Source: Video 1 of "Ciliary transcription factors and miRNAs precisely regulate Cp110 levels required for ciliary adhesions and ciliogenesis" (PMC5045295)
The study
The authors use Xenopus embryos, whose epidermis contains multiciliated cells with motile cilia, to test what Cp110 does in ciliated cells. They reduce Cp110 with an injected morpholino (cp110MO).

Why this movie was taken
It examines fluid movement over the skin of living, anaesthetised stage 32 embryos in a sealed flow chamber. Red-fluorescent 0.5 µm latex beads, shown in grey, were added to the medium as tracers; cilia themselves are not labelled. Three panels side by side, separated by dashed lines: left, uninjected control (uninj. ctrl.); middle, control morpholino (CoMO); right, cp110MO. Each panel carries a fixed printed label with the group and a speed in µm/sec. Epifluorescence, 20x magnification, recorded for 10 s at 60 frames per second; every third frame is kept, so frames are about 0.05 s apart and the movie plays in real time. No clock or scale bar is visible.

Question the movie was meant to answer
How do the beads move over the epidermis, in speed and direction, in each of the three groups?

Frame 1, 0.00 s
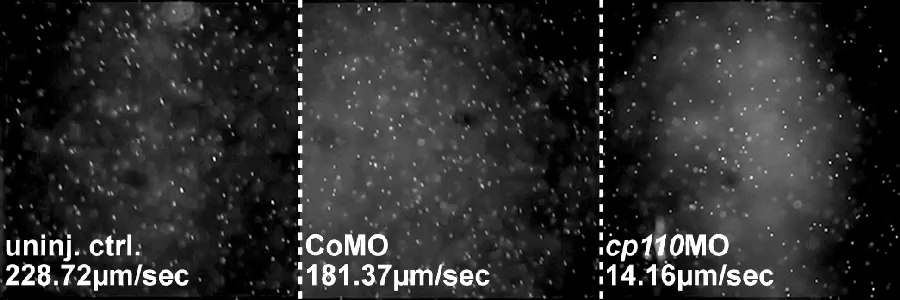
The embryo's skin is a ciliary pump. In Xenopus tadpole epidermis, multiciliated cells are scattered among mucus-secreting and ion-transporting cells. Each carries on the order of a hundred or more motile cilia, every one rooted in a basal body, a modified centriole docked beneath the apical membrane. Dynein motors bend the axonemes, and because basal bodies are aligned within and between cells, the asymmetric strokes add up to a directed current, typically head-to-tail. Cp110 caps centriole distal ends and is best known from other cells as a brake on cilium growth, so it is not obvious whether reducing it should help or harm this pump. Cilia are unlabelled here, so drifting beads report only their combined output.

The uninjected skin already appears to be driving flow: beads near the focal plane are drawn into short streaks sharing one oblique axis, as expected if fluid carries them a few micrometres during a single exposure. CoMO beads look similarly, though less clearly, elongated, while those over the cp110MO skin are mostly round points, consistent with slow fluid and with the printed 14 versus 229 and 181 µm/sec. One frame gives the axis of flow but not its direction, and cannot say whether cilia are missing, immotile or misaligned.

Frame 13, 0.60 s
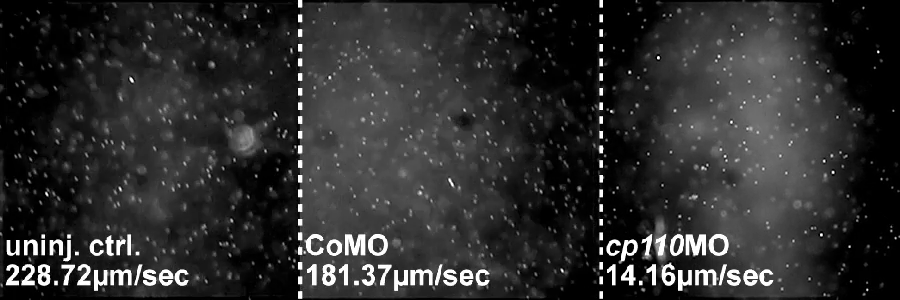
The control epidermis is driving a steady, directed current. Over the uninjected skin, beads advance along the axis of their streaks in nearly equal steps and neighbours keep their spacing, so sequential frames now supply the direction that one frame could not. CoMO beads travel roughly the same way, suggesting that morpholino injection alone leaves the pump largely intact. Fluid at this scale has almost no inertia, so such motion needs continual driving. Its smoothness probably reflects many cilia beating out of phase, their individual strokes averaged out. A large, defocused body crosses the uninjected field more slowly than the small beads, probably because it rides at a different height in the sheared flow.

Over the cp110MO skin, no sweep crosses the field, but the fluid is not at rest. Beads creep about 2–3 µm in 0.6 s, if the printed control speeds set the scale. Close neighbours creep the same way, while separate patches go different ways. Useful ciliary thrust is therefore very weak and uncoordinated across the tissue; too few, weakly motile or misoriented cilia could each explain it.

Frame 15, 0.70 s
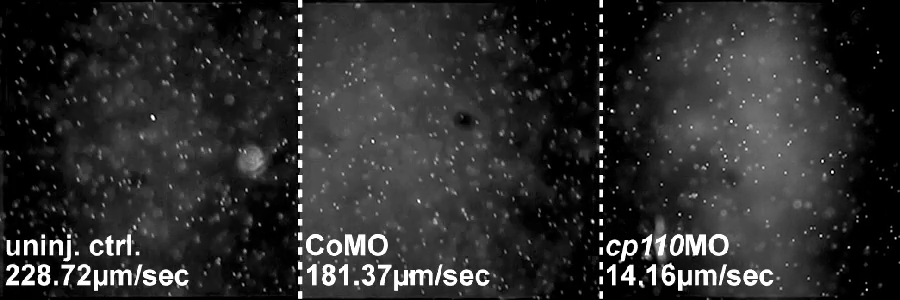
The control epidermis keeps pumping at constant output. Over the uninjected skin, beads cover almost identical distances in the two successive steps, and whole groups of neighbours travel as fixed formations, so the current is locally uniform. CoMO beads share this heading, and their faster ones cover about four-fifths of the uninjected step, in line with the printed speeds. Other CoMO beads lag, probably because they lie at a different height in the sheared flow. Height also explains the large body: two sharp beads catch up with it and pass across it without swerving, so they are likely in another layer.

I should soften my earlier reading of smoothness. Cilia in this tissue are reported to beat 20–30 times per second, with flow pulsing by less than a tenth of its mean (PMC7616087), so each frame step spans about a beat or longer and could hide pulsation.

Over the cp110MO skin, beads shift only about half a micrometre, and no heading is shared across the field. Neighbours still lean the same way, as before, but this interval is too short to separate slow local flow from jitter in any single bead, or to distinguish the possible ciliary causes.

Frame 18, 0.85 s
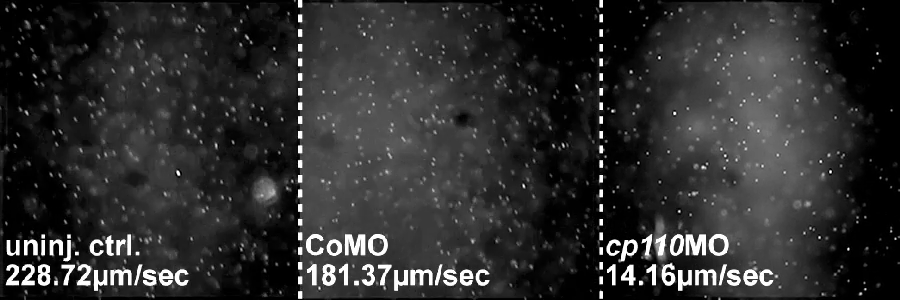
The uninjected skin sustains its output, but the current it drives is not equally fast everywhere. The brightest bead covers nearly the same distance in all three steps, so no surge or decline is resolved. Sharp beads nearer the dim flank advance more slowly, the slowest at roughly two-thirds of that bead's step. Probably the flank curves away there, leaving in-focus beads farther from the cilia, though uneven multiciliated-cell output could contribute. This narrows my earlier "locally uniform" to small neighbourhoods. It also suggests that location, not only height, contributes to the large body's slowness.

The CoMO current streams on while the dim outline of the skin stays in place, so the drift there belongs to the fluid. The fixed dark spot is weaker evidence, because spots alike in form lie at nearly the same places over the uninjected and cp110MO embryos; these are probably specks in the optical path rather than pigment.

Over the cp110MO skin, beads shift by well under a micrometre in 0.15 s, so no delayed or intermittent burst of propulsion appears. Their small shifts still agree between neighbours, which favours a slow local current over a dead fluid.

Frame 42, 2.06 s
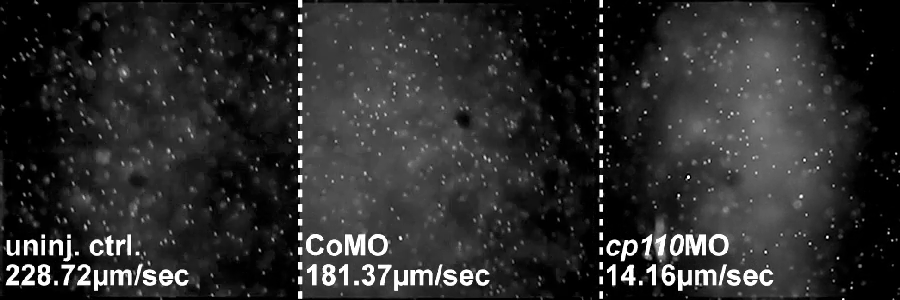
Both control skins keep their pumps running for more than a second, longer than a brief burst would explain. At about 20 beats per second, this interval would cover some two dozen strokes. Over the uninjected skin the brightest bead advances on its old heading, while the large body crosses two nearly equal steps at roughly half that pace before being swept off the field. At that bead's speed, fluid would cross the whole field in under a second, so most beads there are probably newcomers, yet their streaks keep the same axis. CoMO streaks also keep their slant, although beads are too crowded to follow individually across these longer gaps.

The cp110MO skin turns out to have slow, local currents instead of one stream. Most beads drift about 5 µm in 1.2 s along smooth, often curved paths with their neighbours, but patches some tens of micrometres apart move in different or opposite directions, and beads at one flank head inward. Neither movement of the embryo nor uniform drift in the chamber could do that. Weakly driven patches of cilia, not pulling together, are the likelier source, though no cilia are seen.

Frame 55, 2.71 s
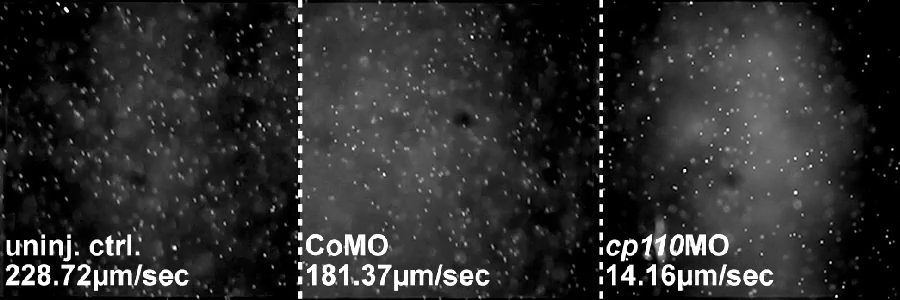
The uninjected epidermis keeps renewing its current, with no sign of ciliary fatigue or stalling. A bright bead crosses the skin within 0.35 s on a gently steepening path, passing beside a fixed dark spot. Its speed eases by only about a tenth, much as expected if it enters slower parts of a lasting flow. Neighbouring beads cover similar steps on the same heading, so this bead reports the stream rather than its own motion. The CoMO skin also keeps its slanted streaks and passing beads, so its pump is still running.

Over the cp110MO skin, beads shift by about 2.5 µm in 0.65 s, the more mobile ones by about 5 µm. Beads of 0.5 µm should diffuse about 1–2 µm in that time, but diffusion would not send neighbours the same way, as happens here. The fluid is therefore being moved, slowly and patch by patch. The printed 14 µm/sec exceeds this pace; it may describe other beads or embryos, or include frame-to-frame jitter, which cannot be told here. Transport remains weak, and its ciliary cause remains unseen.

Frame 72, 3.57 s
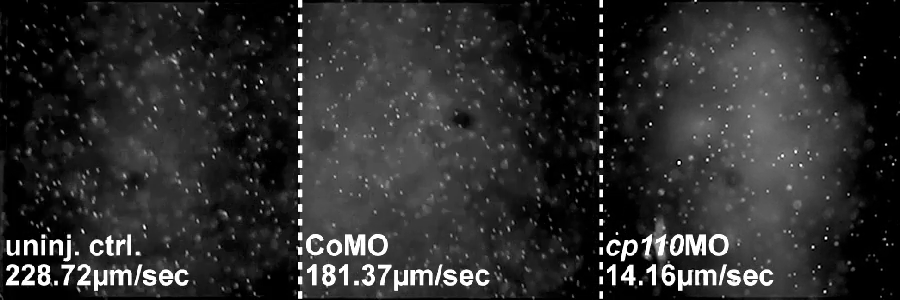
The uninjected epidermis carries its fluid along as a coherent stream, and the particles in it are passive. Two bright particles, one of them larger and probably a clump of beads, cross the flank side by side between 3.02 and 3.27 s. They cover nearly equal distances, and their spacing narrows by less than a tenth. Size therefore does not set speed here, which supports location or height, rather than bulk, as the reason the earlier large body lagged. Both paths steepen slightly, so the current probably bends gently with the local arrangement of multiciliated cells or the body contour. CoMO streaks keep their shared slant, so that pump also continues.

Over the cp110MO skin, slow streams gather toward at least two sites about 60 µm apart, where beads tend to fade from focus. Most beads move about 3–4 µm in 0.86 s, and one bright bead about 5 µm. Multiciliated cells in this skin are reported to lie 40–80 µm apart (PMC7616087), so each site could be a cell whose remaining cilia still pull fluid toward it. That is a guess from the spacing.

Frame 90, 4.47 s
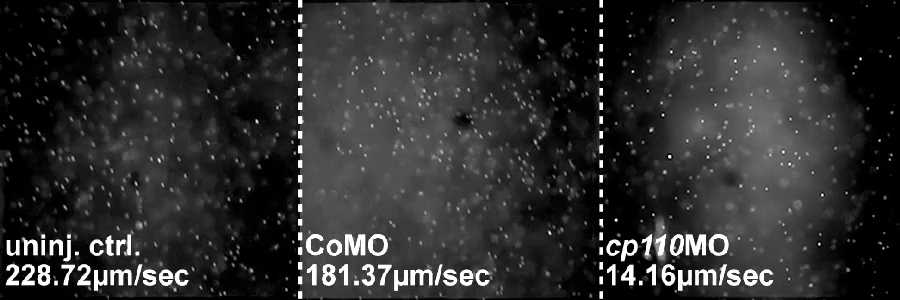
The uninjected epidermis holds its pumping output nearly constant. Three bead groups crossing the flank at different times cover equal distances per 0.15 s to within about 5%. One is a tight trio at the start, and another is a row of beads entering the last step, and both keep their arrangement as they move. Each step spans several beats, assuming about 20 per second, so it averages out single strokes but would still expose a stall. The CoMO skin also keeps its slanted streaks.

Over the cp110MO skin, the bright bead creeps steadily one way instead of jittering, at roughly one-thirtieth of the uninjected pace. It is not a lone drifter: its neighbours move with it, and most beads elsewhere advance 3–4 µm along their own local streams. A bead beyond the flank creeps toward the skin too, more slowly. Leftover chamber flow could add to this, but on its own should not turn and converge over such short distances, so weak, locally directed ciliary push is now the better explanation.

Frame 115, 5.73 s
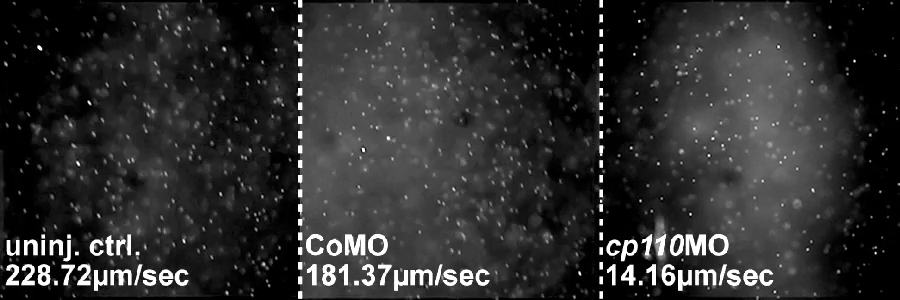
The uninjected epidermis still pumps at a steady rate, now followed over longer runs. Two bright beads crossing the flank about two-thirds of a second apart cover almost the same distance in 0.2 s on the same heading. A close pair of beads accompanies the second with only a small change in spacing, so the ciliary field is moving the surrounding fluid, not isolated particles.

Over the CoMO skin, what is probably one bright bead passes the fixed dark spot at about five-sixths of that pace, close to the printed ratio. One embryo per panel cannot show whether this modest difference reflects injection, mounting or natural variation.

Over the cp110MO skin, beads keep sliding along the same local streams, about 5 µm in 1.26 s for most, curving around one another's paths rather than crossing the field. The creeping bright bead fades from prominence, perhaps by leaving the focal plane, as other beads tend to do where these streams meet. The slow circulation persists, but no recovery of tissue-wide transport appears.

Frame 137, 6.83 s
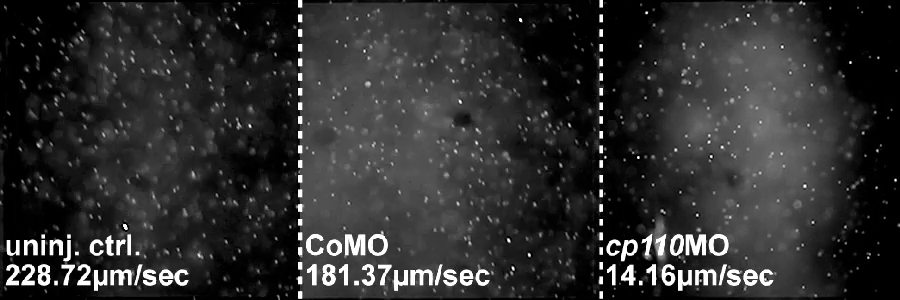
The uninjected epidermis drives a current whose shape, as well as its speed, is stable. Two bright particles cross the flank about half a second apart on neighbouring paths, and both turn gradually steeper as they advance, from roughly 50° to 65° across the field. Each keeps its pace to within about 5% throughout, with the second perhaps 7% slower. A bend repeated by separate particles belongs to the flow field rather than to either particle, which strengthens my earlier suggestion. Probably the orientation of ciliary strokes varies gradually across the skin, or the body contour turns the stream; unlabelled cilia leave both open.

The CoMO skin keeps its slanted bead streaks, so its pump continues.

Over the cp110MO skin, most beads drift about 4 µm in 1.1 s, during which fluid at the printed uninjected speed would travel about 250 µm. A small cluster near the upper flank shifts by a similar distance as a group, so it is carried rather than stuck. Few beads stay truly fixed. The skin still moves fluid, but at a few hundredths of the control pace and in several directions at once.

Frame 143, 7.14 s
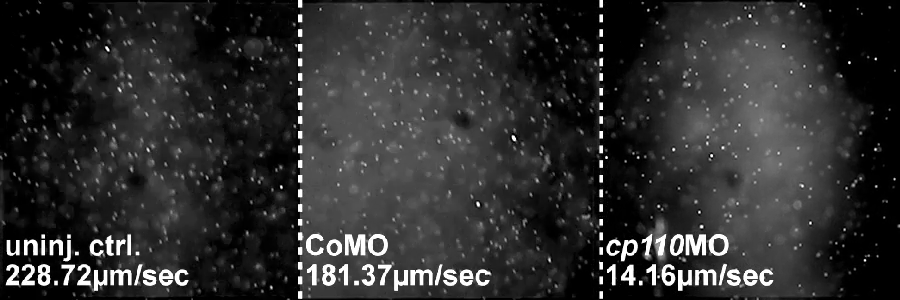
The CoMO skin drives a current that runs in three dimensions, not only across the field. Over 0.26 s, one particle shrinks from a broad, dim disc to a small, bright streak as it travels past the fixed dark spot, so it is moving into the focal plane. Probably the stream follows the curved flank, although a particle settling or drifting between fluid layers would look similar. Its pace stays near seven-eighths of that of a bright uninjected bead and changes little as it sharpens. Modest height differences therefore need not alter speed much, which weakens my use of height to explain slow particles.

Over the uninjected skin, a second bright bead follows nearly the same path about 0.16 s behind the first, in almost equal steps. The first again turns steeper downstream, so the bend in the current persists.

Over the cp110MO skin, beads move only about a micrometre, but neighbours still move together, so the slow local streams continue. No tissue-wide transport is resolved in this interval.

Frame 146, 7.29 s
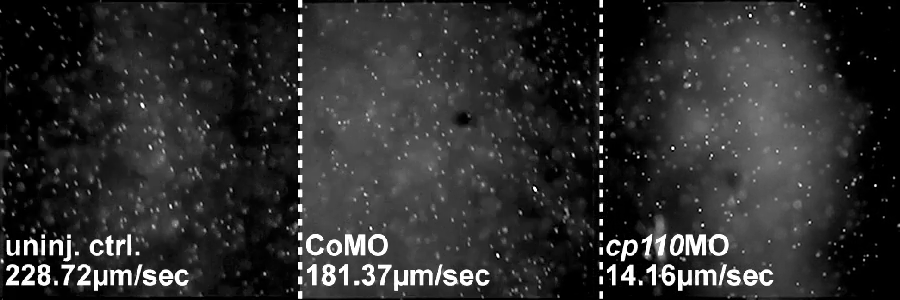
The control skins' currents run smoothly across the spaces between multiciliated cells. Over the uninjected skin, a bright bead and the one following it cover almost equal distances each step, easing by perhaps 5%. The follower's path steepens as it moves downstream, which again fits a bend in the stream. At the printed speed this interval spans about 35 µm, close to the 40–80 µm spacing reported for multiciliated cells in this tissue (PMC7616087). The absence of marked surges suggests that neighbouring cells' flows merge at bead height, although the cells themselves are unseen.

Over the CoMO skin, two bright particles, roughly 40 µm apart on the same scale, keep their separation and heading at about five-sixths of the uninjected pace. That pump is therefore coherent too, only modestly slower.

Over the cp110MO skin, sharp beads shift less than the 2 µm expected at the printed speed, so that value probably does not describe every bead. Their shifts remain ordered between neighbours, which fits the slow local streams seen over longer intervals rather than beads stuck to the surface.

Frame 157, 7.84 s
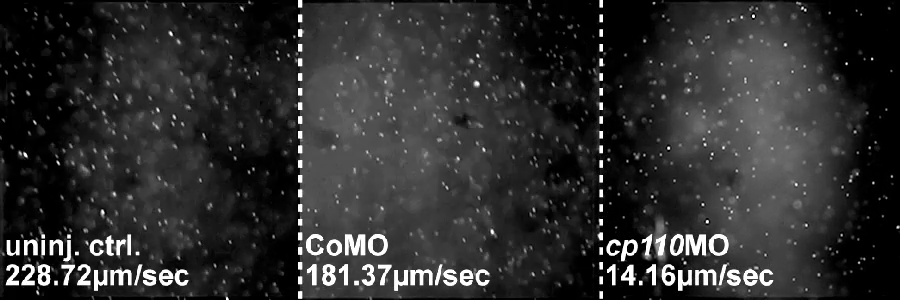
The uninjected epidermis keeps a stable speed pattern as well as a stable output. The brightest bead and another crossing the same region nearly half a second later cover almost equal distances in 0.1 s, with roughly ten ciliary beats between them if cilia beat about 20 times per second. A pair nearer the dim flank holds its spacing for 0.25 s but moves about a tenth slower, and beads farther out are slower still. This gradient was already present at 0.85 s, so it probably reflects body contour or multiciliated-cell arrangement rather than a passing lapse.

Over the CoMO skin, beads keep streaming past the fixed dark spot along the same slant, so that pump also persists.

Over the cp110MO skin, the printed speed predicts nearly 8 µm of travel, yet most beads move only about 2 µm. The small flank cluster drifts a few micrometres together, so it is carried by the fluid rather than held in place. The weak circulation therefore continues, slower over most of this skin than the printed value, and the ciliary defect itself remains unseen.

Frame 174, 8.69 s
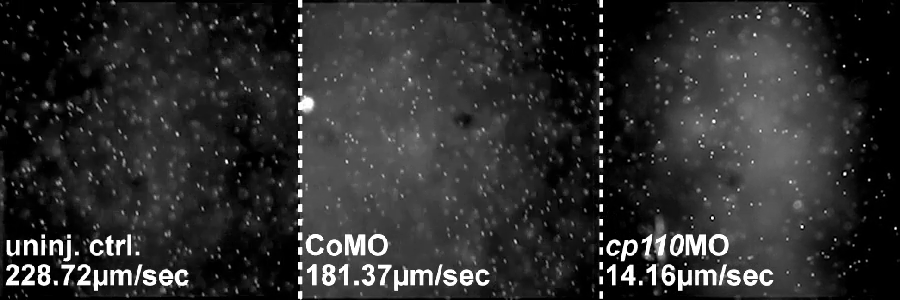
The CoMO skin drives a current whose layers move at markedly different speeds. A large, defocused body shrinks toward focus as it sweeps along the stream and covers roughly one and a half times the distance of a bright uninjected bead in equal time. A second, very bright body enters later and moves at only a little over a third of the usual uninjected pace, in nearly equal steps and on a steeper heading. It is probably in slower fluid near the skin or at the edge of the stream, although drag from mucus is possible. This corrects my 7.14 s suggestion that height matters little, and means the printed 181 µm/sec need not be the fastest flow present.

The uninjected skin keeps pumping along its usual axis.

Over the cp110MO skin, most beads move about 3 µm in 0.85 s, still along separate local streams, with no fast stream at any visible focus. Hidden flow just outside the focal plane is therefore less likely to explain the deficit.

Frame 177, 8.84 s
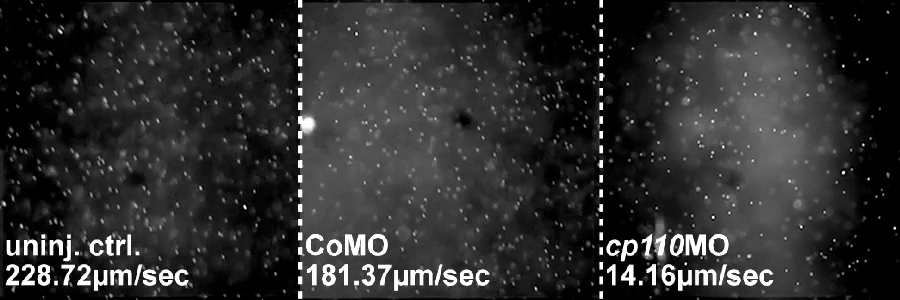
The uninjected epidermis drives a sheared current that holds a steady speed at each location. Three beads at increasing distance toward the dim flank cover nearly equal steps over 0.15 s, but the middle one moves about a fifth slower than the innermost and the outermost about a third slower. The brightest bead is in the middle group and matches a dimmer neighbour's pace, so speed follows position rather than particle size. Probably thrust falls off where the body curves away from the focal plane, or where multiciliated cells contribute less.

Over the CoMO skin, the very bright body keeps its slow, even pace. Small beads near the same margin move about a third faster than it, yet still at less than half the typical uninjected pace, so the slow fluid there is probably regional. This weakens my 8.69 s suggestion of mucus drag on that body, although some extra drag or a lower height could explain why it lags them.

Over the cp110MO skin, beads shift by well under a micrometre; at the printed speed only about 2 µm of travel is expected, so this interval adds little about the defect's cause.

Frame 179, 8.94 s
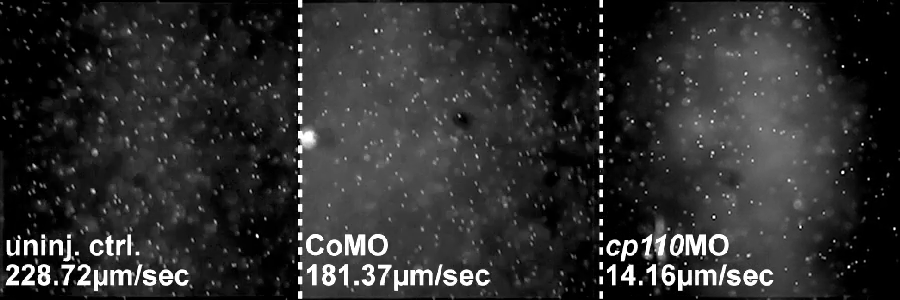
The CoMO epidermis drives a current that weakens by degrees toward one margin. The very bright body there advances in two nearly equal steps, at a bit under half the pace of the brightest uninjected bead, while a small bead farther into the field covers about two-thirds of that bead's step. The body's path is also steeper than the small bead's, so speed and heading appear to change together across the stream. This supports regional slow fluid over mucus dragging on one particle, probably because of body contour or uneven multiciliated-cell output, though particle height could add to the difference.

The uninjected skin keeps its pump and speed gradient. The brightest bead and a close pair upstream move in almost equal steps, and the pair keeps its spacing, while beads farther toward the dim flank lag.

Over the cp110MO skin, beads move less than half a micrometre. The printed speed predicts only about 1.4 µm of travel here, so this short interval neither adds to nor weakens the evidence for slow local streams.

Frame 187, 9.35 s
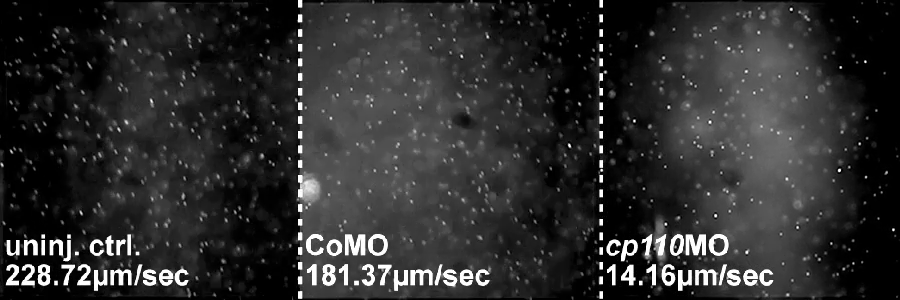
The CoMO epidermis sustains a slow stream at its margin that barely changes over 0.4 s. The very bright body advances in near-equal steps at about two-fifths of a bright uninjected bead's pace, while broadening and dimming as it leaves the focal plane. Its speed does not change with that shift in height, so regionally weak flow now looks more likely than height to explain its slowness, although the size of the shift is unknown.

The uninjected skin likewise holds its output: a bright bead covers equal distances, within a few percent, for 0.25 s, or about five beats at 20 per second. A larger, defocused body beside it keeps about nine-tenths of that pace. Unlike the half-speed body seen earlier, this one shows that large or out-of-focus particles can nearly keep up, so location probably matters more here too.

Over the cp110MO skin, the printed speed predicts roughly 6 µm of travel, yet most beads move only about 1.5 µm, neighbours together and separate patches apart. The slow local streams thus persist without joining into tissue-wide transport, and the ciliary cause remains unseen.

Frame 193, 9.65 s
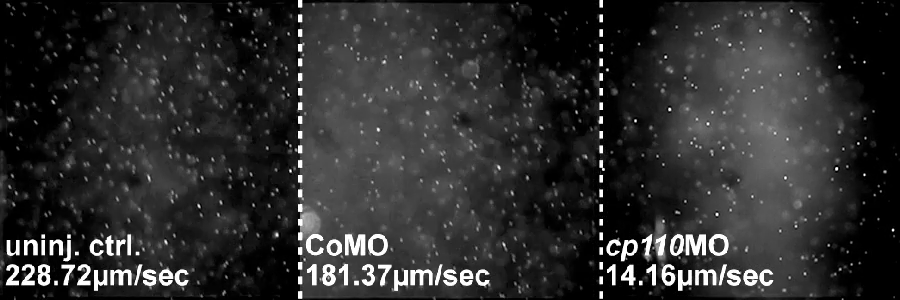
The uninjected epidermis keeps its flow steady through depth as well as time. Its brightest bead covers six nearly equal steps over 0.3 s, turning slightly steeper downstream as others did. Nearer the dim flank, one blurred particle sharpens to a point while its neighbour blurs into a disc, yet each holds its pace, at roughly 70% and 80% of the brightest bead's. Vertical shifts large enough to change focus therefore alter speed little here. The two could share one inclined stream at different heights, though settling would look similar.

Over the CoMO skin, slanted streaks continue, but the large body at the margin dims further and slows to just over a quarter of the uninjected pace. This qualifies my 9.35 s claim that its speed was independent of height: changing height or weaker flow downstream could explain the slowing.

Over the cp110MO skin, most beads move only about a micrometre, although the printed speed predicts about 4 µm of travel. They still move in step with their neighbours, so local streams remain, while transport across the tissue stays negligible. The ciliary cause remains unseen.

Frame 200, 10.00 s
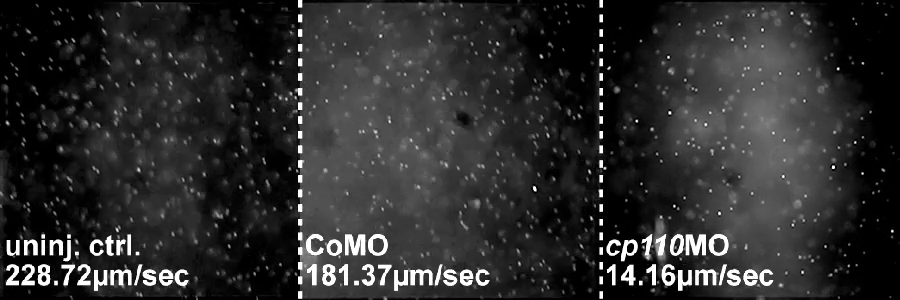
The CoMO epidermis drives part of its current as fast as the uninjected skin does. One particle sharpens from a broad disc to a bright streak as it sweeps past the fixed dark spot, keeping nearly equal steps for 0.35 s at about the pace of bright uninjected beads. Its path steepens from roughly 55° to 67°, so this stream bends too. My earlier five-sixths ratio therefore does not hold everywhere over this skin. The constant pace during refocusing again suggests that modest height changes matter little here.

The uninjected skin pumps steadily to the end, with successive bright beads covering similar steps; over its middle, mean bead speed has stayed within about 3% at every step of the recording.

Over the cp110MO skin, most beads move about 1.4 µm, although about 5 µm of travel is predicted. The local streams keep much the same pattern they had at the start, at roughly one-fiftieth of the uninjected pace. Losing Cp110 therefore probably leaves the pump weak and uncoordinated rather than completely dead or merely interrupted. Fewer, shorter, weakly motile or misaligned cilia all remain possible; separating them requires seeing cilia and basal bodies.

